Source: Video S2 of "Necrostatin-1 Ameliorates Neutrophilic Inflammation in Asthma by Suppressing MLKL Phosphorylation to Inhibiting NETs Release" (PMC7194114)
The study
The authors study neutrophil extracellular traps (NETs, web-like structures of DNA and proteins from neutrophils) in neutrophil-dominated asthma, using patient sputum, a mouse model and isolated human neutrophils. They also test the small molecule necrostatin-1 (Nec-1) on these cells.

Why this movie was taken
It is the stimulated group without drug, in a set of four: untreated control, PMA alone (this movie), and PMA with 50 or 100 µM Nec-1. Neutrophils from the blood of healthy donors were treated with 25 nM PMA, a chemical stimulus. Single panel: the light-field image (grey) shows cell shape and structure; the overlaid green is Sytox Green, a DNA dye that does not cross intact membranes, so it reports DNA the dye can reach. Automated live-cell imaging at 36°C, one image every 5 min for 4 h; the methods put the first image at 30 min of PMA, so the printed clock (0:00:00 to 4:00:01) apparently counts from the start of imaging. Scale bar 100 µm.

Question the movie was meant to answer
How do the shape of the neutrophils and the Sytox Green signal behave over time under PMA?

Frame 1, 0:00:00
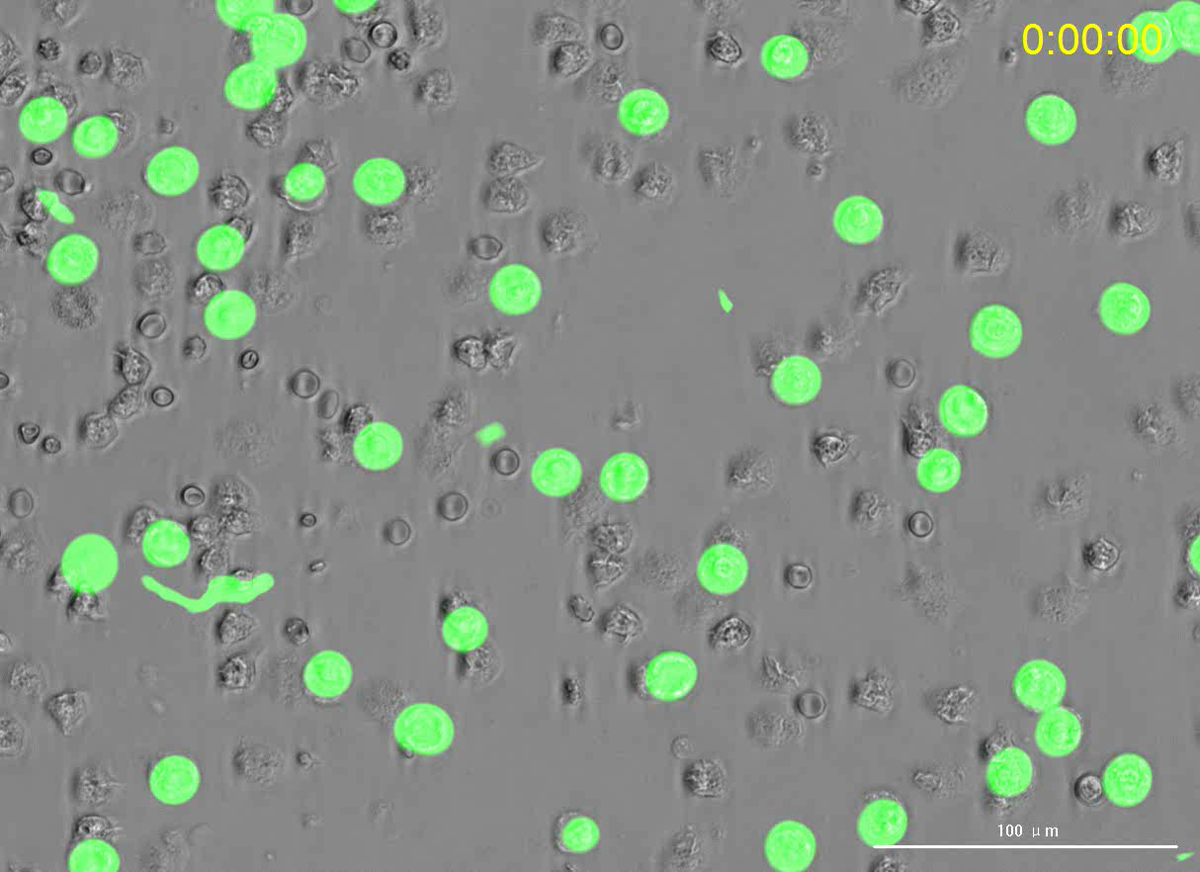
These are human blood neutrophils, short-lived killers that carry a lobed nucleus and protease-filled granules. PMA bypasses surface receptors and activates protein kinase C. From other work, this drives the NADPH oxidase to make reactive oxygen; elastase and myeloperoxidase then help chromatin decondense, the nuclear envelope fails, and the plasma membrane finally ruptures, releasing DNA as NETs, typically over 2 to 4 h. Sytox Green reports only the late part, when dye can reach the DNA, so cell shape must reveal the earlier steps. This run is the drug-free reference for the Nec-1 movies.

Most neutrophils still exclude the dye after about 30 min of PMA. They are granular, and many are irregular or flattened against the substrate, consistent with activation and adhesion; cells in the untreated control movie are mostly compact and round, about 9 µm wide. The smooth, rimmed discs without granules are probably contaminating red cells.

About forty cells already admit Sytox. Their signal fills rounded profiles about 16 µm wide with no visible lobes, suggesting swollen, permeable cells with dispersed chromatin, although saturation could hide lobes. This is early for PMA-induced NETosis, yet the untreated control opens with only two such cells among about fifty. Damage during isolation alone is therefore a weak explanation; PMA may have killed some before imaging, unless the wells were handled differently. A strand roughly 40 µm long is extracellular DNA, from either an early NET or a lysed cell.

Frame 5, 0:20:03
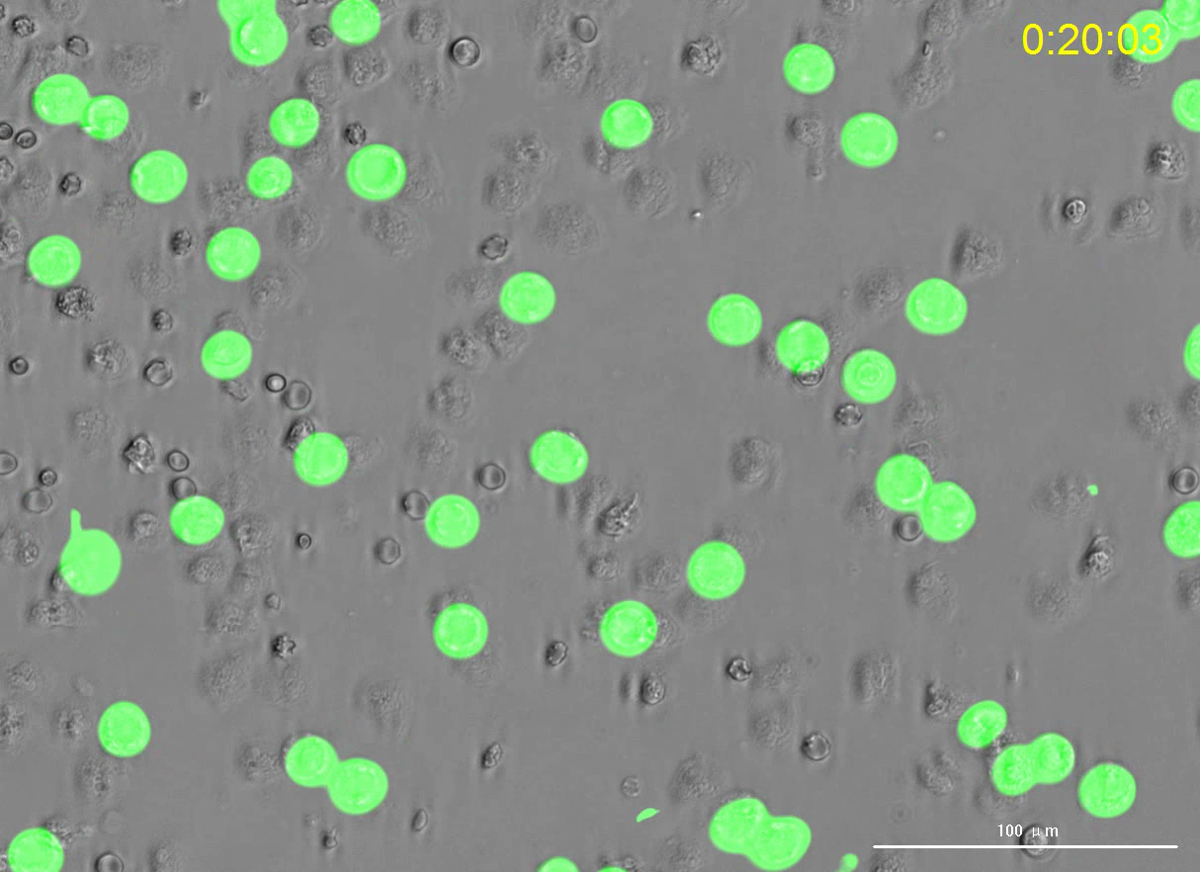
The dye-excluding neutrophils are mainly spreading and settling onto the substrate. Many ruffled, high-contrast cells have become broader, fainter, granular patches that hold their positions, while a few stay compact. This fits activation: in other work, protein kinase C signalling increases integrin adhesion and remodels actin. Lobed nuclei cannot be resolved here, so chromatin decondensation could be starting unseen.

The number of Sytox-positive cells barely changes, and I see no clear case of a spread neutrophil becoming permeable. The positive cells slide tens of micrometres past their spread neighbours, as the red cells also do, so they are loosely attached or floating. They probably died before adhering or lost their hold, but their movement does not show whether early PMA-driven death or handling killed them. Their signal widens by roughly a tenth, probably through continued swelling, although brighter dye could mimic it.

The extracellular DNA strand drifted out of view, so it was not anchored. One large positive cell gains a short DNA-containing tail, either leaking chromatin or a captured fragment.

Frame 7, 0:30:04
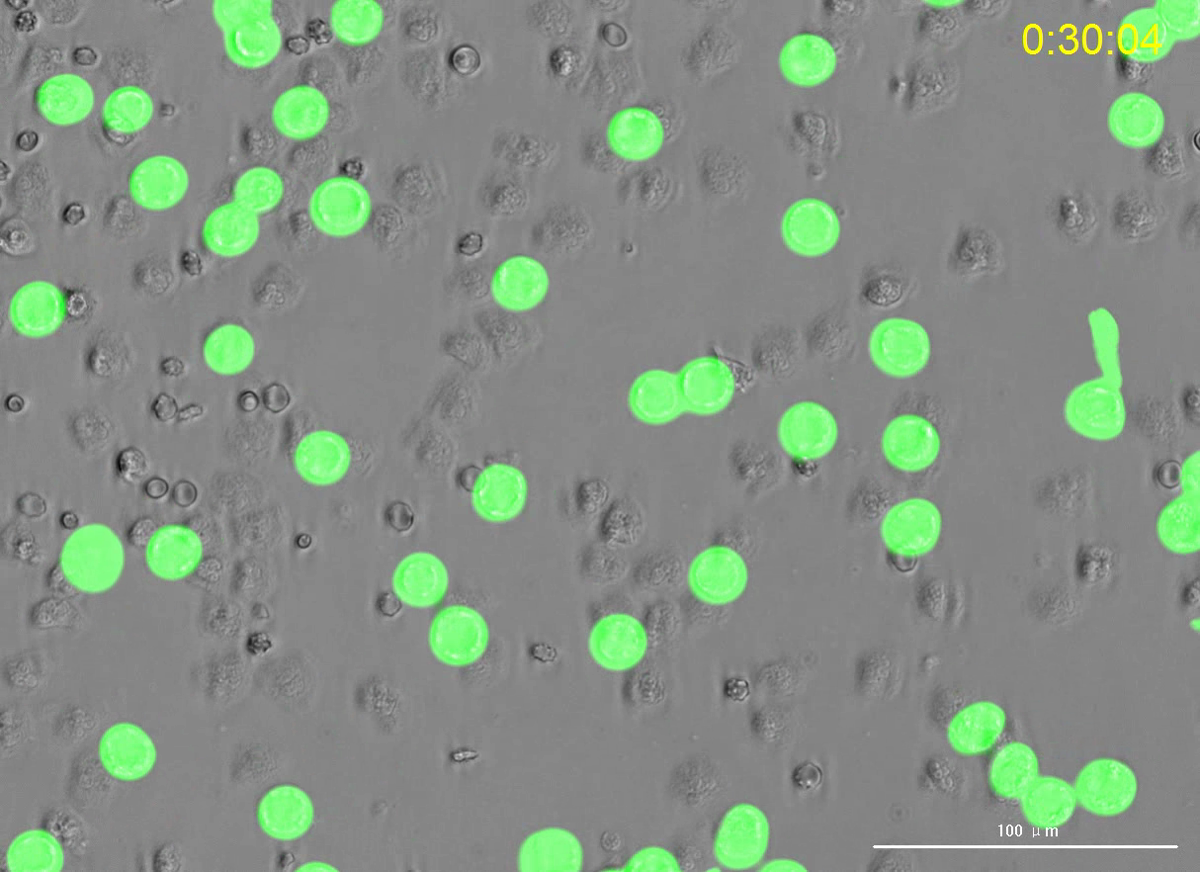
The adherent neutrophils still keep their membranes closed to Sytox, and I can find none that turns positive in place. About an hour into PMA by the methods' timing, that fits the known lag before membrane rupture. Their shapes are now diverging. Some ruffled cells flatten further, while a few spread cells shrink to a compact, sharper granular body without leaving their spot. This is probably cortical contraction or partial loss of adhesion, which could precede NETosis but is not specific to it.

The positive cells keep drifting, some by more than 30 µm, and their number is nearly constant, so they still look like deaths that preceded the recording, whatever their cause. They widen slightly at most.

The large cell lost its DNA tail within five minutes and is smooth again, so the tail was probably a loosely held fragment rather than chromatin it was leaking. Likewise, a strand roughly 25 µm long drifts in and meets a positive cell, so that cell did not visibly extrude it.

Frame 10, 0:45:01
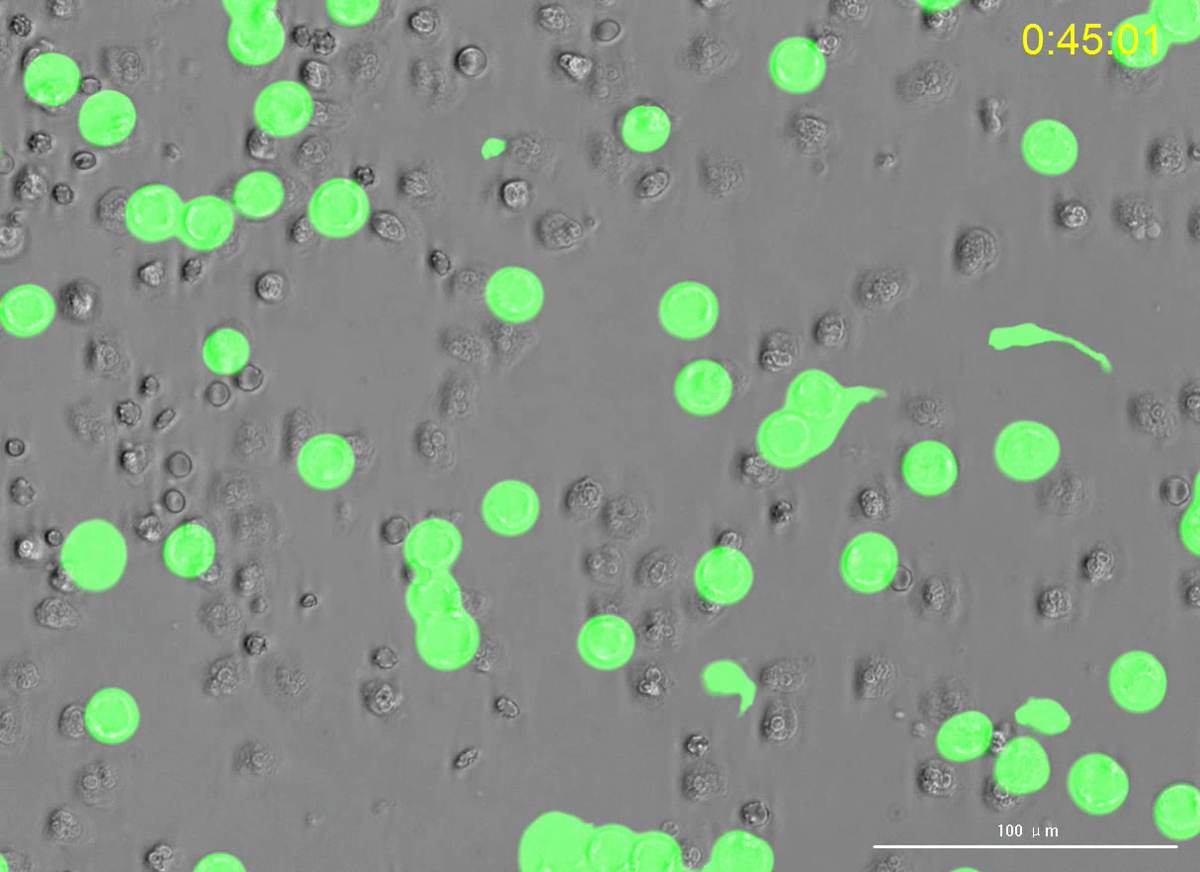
Retraction is now becoming the main trend among the dye-excluding neutrophils. Many broad, faint cells have drawn in, some from about 15 to 10 µm across, into compact bodies with sharper edges, without leaving their spot, while others stay flat. In other work, PMA-stimulated neutrophils spread, then round up as actin and microtubules disassemble before NET release, so this is probably that step, although simple loss of adhesion would look similar. Several retracted cells show smooth, rounded internal bodies where they were only granular before. These could be nuclear lobes rounding up or vacuoles; without a membrane-permeant DNA dye I can't tell which.

I can find no retracted cell that admits Sytox, so shape change is preceding membrane failure.

The Sytox-positive cells keep drifting without a clear rise in number. More loose DNA strands float among them. One positive pair gains a DNA tail as a drifting strand reaches it, so it probably snagged the sticky chromatin rather than releasing it.

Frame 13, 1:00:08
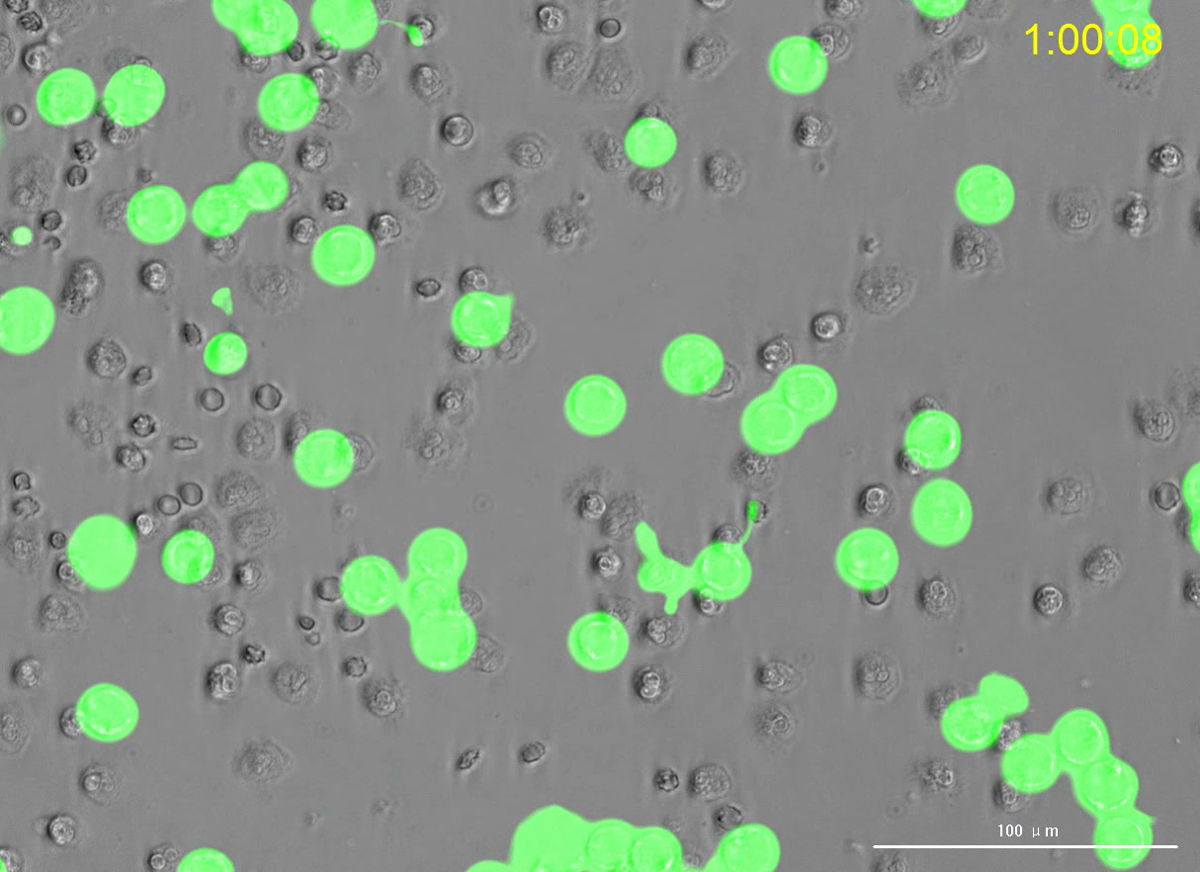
The adherent neutrophils are mostly still in the pre-rupture phase: more of them are contracting into compact, sharp-edged bodies. The smooth rounded bodies inside retracted cells are clearer and often two or three together, which resembles nuclear lobes swelling as chromatin loosens, though vacuoles remain possible. Some neighbours are still broad and granular, so the cells are not in step. One cell near the edge of the field may already be failing: it was pale, rounded and dye-free at 0:55 and holds a round Sytox spot about 6.5 µm wide at 1:00, probably its nucleus, though a caught fragment would look similar.

The loose DNA behaves as adhesive. The positive pair sheds its strand and stays smooth, supporting capture over release. That strand and a second one, which briefly draped another positive cell, gather at a small, spiky, drifting body about 7 µm wide, then bridge it to a positive cell. The body is probably a crenated red cell with no DNA of its own, so its Sytox spot marks where the strand sticks.

The positive cells have swollen from about 16 to 19 µm since the start, and most now move only 1–2 µm in five minutes instead of about 6, so they are settling. They also gather into chains, probably as currents bring them together and exposed chromatin glues them, with no clear rise in their number.

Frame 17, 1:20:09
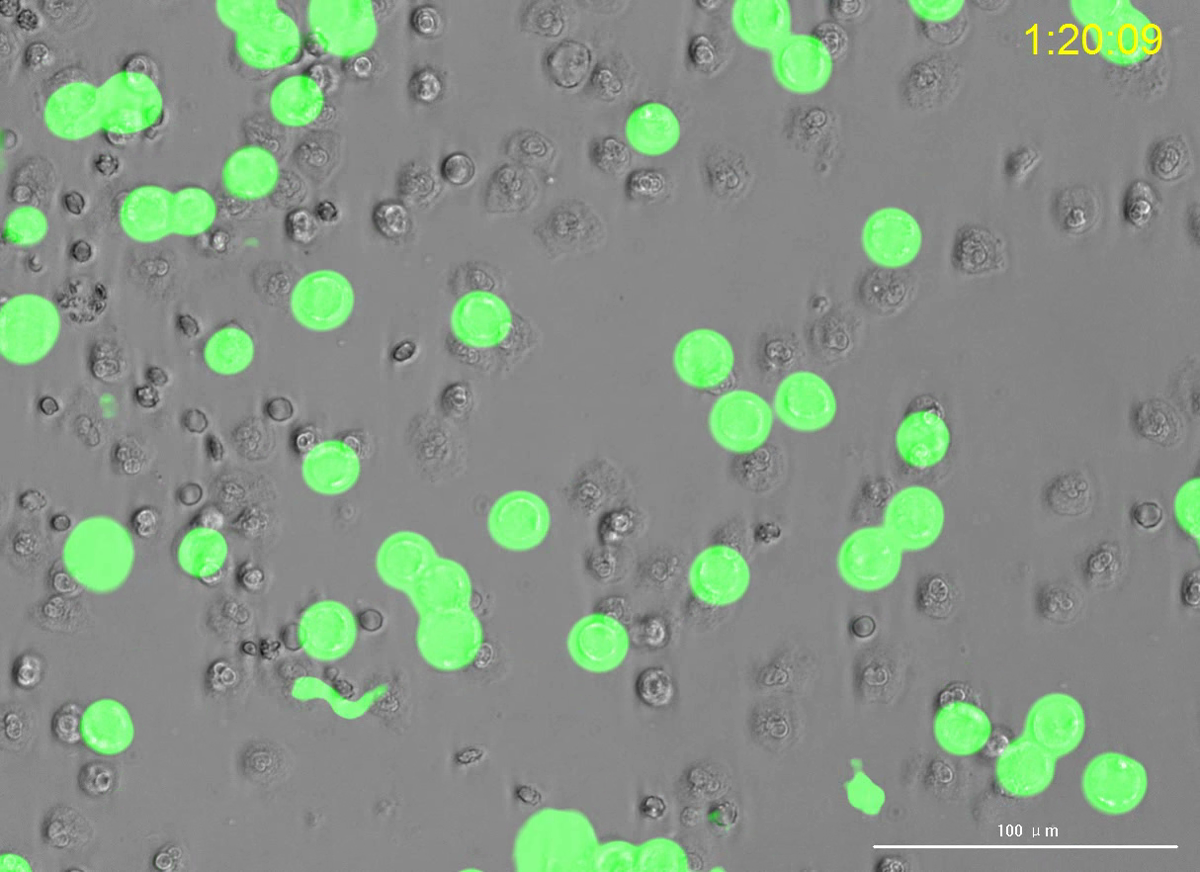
The first convincing membrane failure in view is now under way. Near the edge of the field, a Sytox spot about 6 µm wide at the last note grows stepwise to about 14 µm, shifting only a few micrometres. Dye is probably reaching a compact nucleus whose chromatin then loosens and swells, as in NETosis, though lysis or greater dye uptake would look similar. Unlike the floating positive cells, this one makes the transition during the recording.

Most adherent neutrophils still exclude Sytox, and their retraction is less one-way than I suggested: several have thin granular skirts around a compact centre holding two or three rounded bodies, and some compact cells have re-spread. Their actin and adhesions are therefore probably still working.

A DNA ribbon appears to pass between positive cells, briefly wraps one, then lies free, about 30 µm long; the cells are left smooth. This again supports sticky, already released DNA over fresh extrusion.

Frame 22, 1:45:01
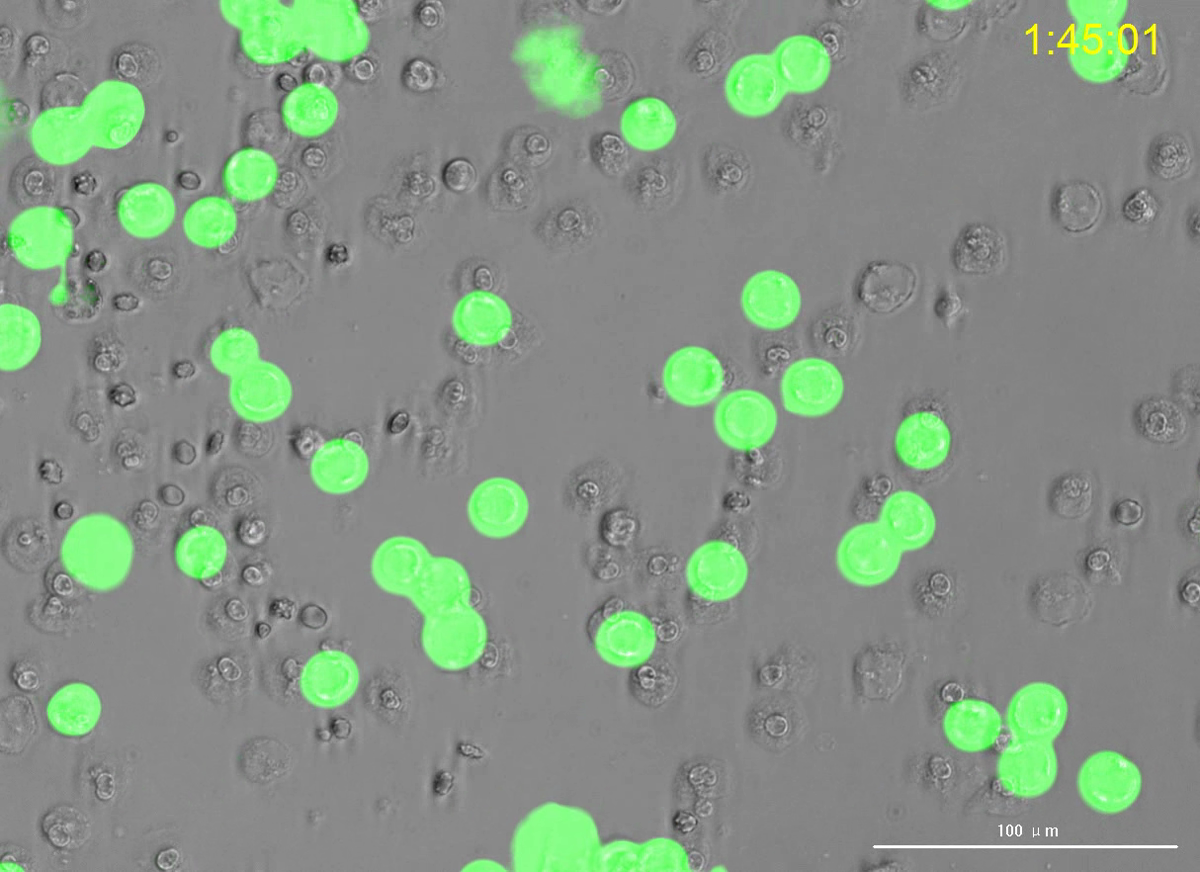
An adherent neutrophil has just ruptured where it sat, giving the first clear NET-like release. At the last note it excluded Sytox and was a pale, rounded cell about 16 µm wide with a sharp outline. Sytox appears there abruptly between 1:30 and 1:35, and the ragged, diffuse cloud reaches about 30 µm and stays put. Failure within one five-minute interval after a long dye-free phase fits NETosis: decondensed chromatin probably swelled against the membrane until it burst, though lysis is not excluded.

The nuclei of cells that still exclude dye appear to be remodelling. In several, two or three lobes have merged into one smooth ring about 7 µm wide inside a granular skirt. In at least two others the lobes seen at 1:20 are gone, in one fading between 1:30 and 1:45, which leaves a clear, smooth-outlined body 16–20 µm wide. In other work, lobes merge and chromatin then expands through the cell before the membrane breaks (PMC6138659). The same is probably happening here, so more neutrophils now resemble the first cell before rupture, although vacuolation remains possible.

The cell that turned positive earlier keeps swelling, from about 15 to 21 µm, but stays smooth-edged. Its new DNA tail could be captured or released. The early positive cells have almost stopped drifting and no longer swell.

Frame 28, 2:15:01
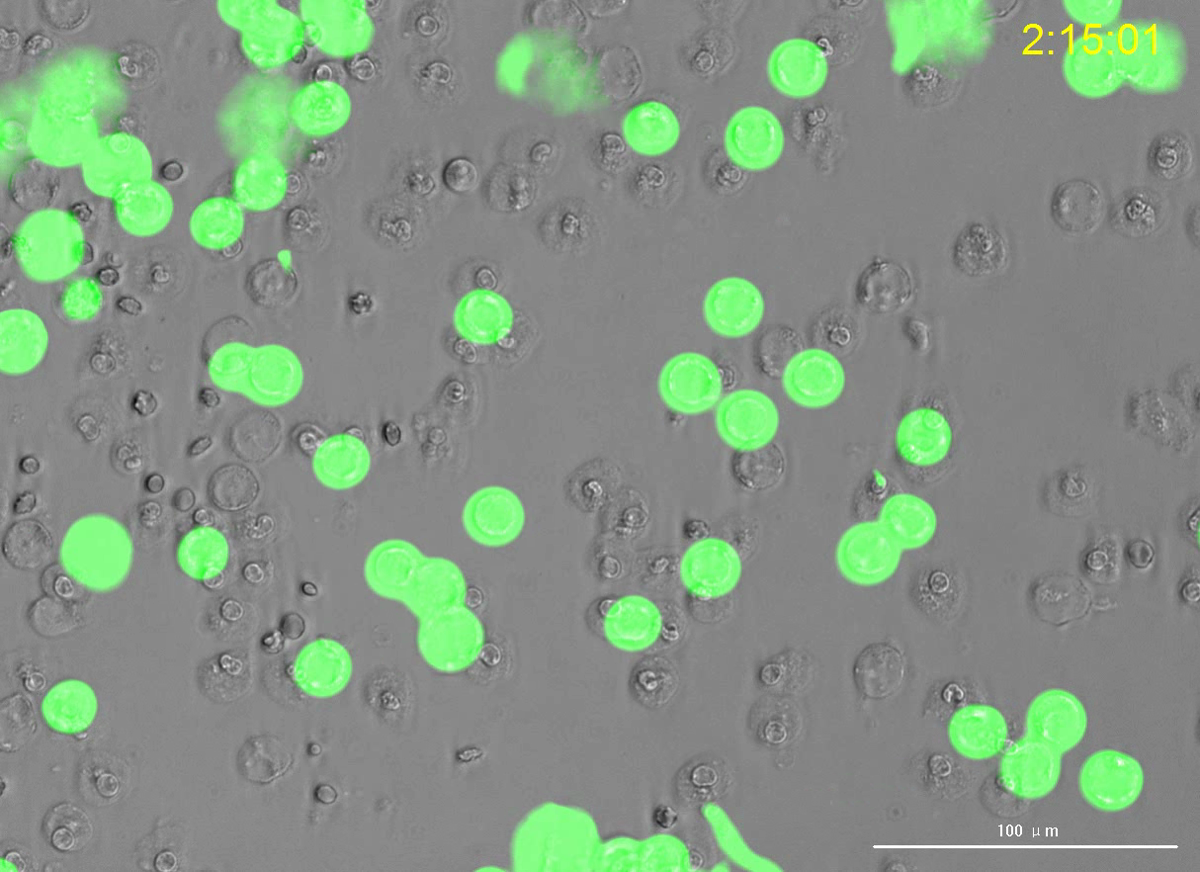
NET-like release is now spreading through the adherent neutrophils, about 2.5 h into PMA. Four new diffuse Sytox clouds appear, at about 1:50, 1:55, 2:05–2:10 and 2:15, and at least three arise where a pale, dye-excluding cell sat. The best-resolved one is a rounded cell that admits faint dye at 2:05 and is a stationary cloud about 25 µm wide by 2:10. This supports the clear, rounded state as the step before rupture, with chromatin probably decondensed while the membrane still holds.

More cells are entering that state. One irregular, spread neutrophil rounds up to about 17 µm between 2:10 and 2:15; the Sytox fragment on its edge was probably caught, since a loose strand floated nearby just before.

A compact granular neighbour fills with Sytox by 1:55 without forming a cloud, so permeability alone does not mean NET release. The tail I described at 1:45 reached this cell and vanished within five minutes, favouring a snagged bridge. The first cloud thins, probably as its DNA disperses, though bleaching could contribute.

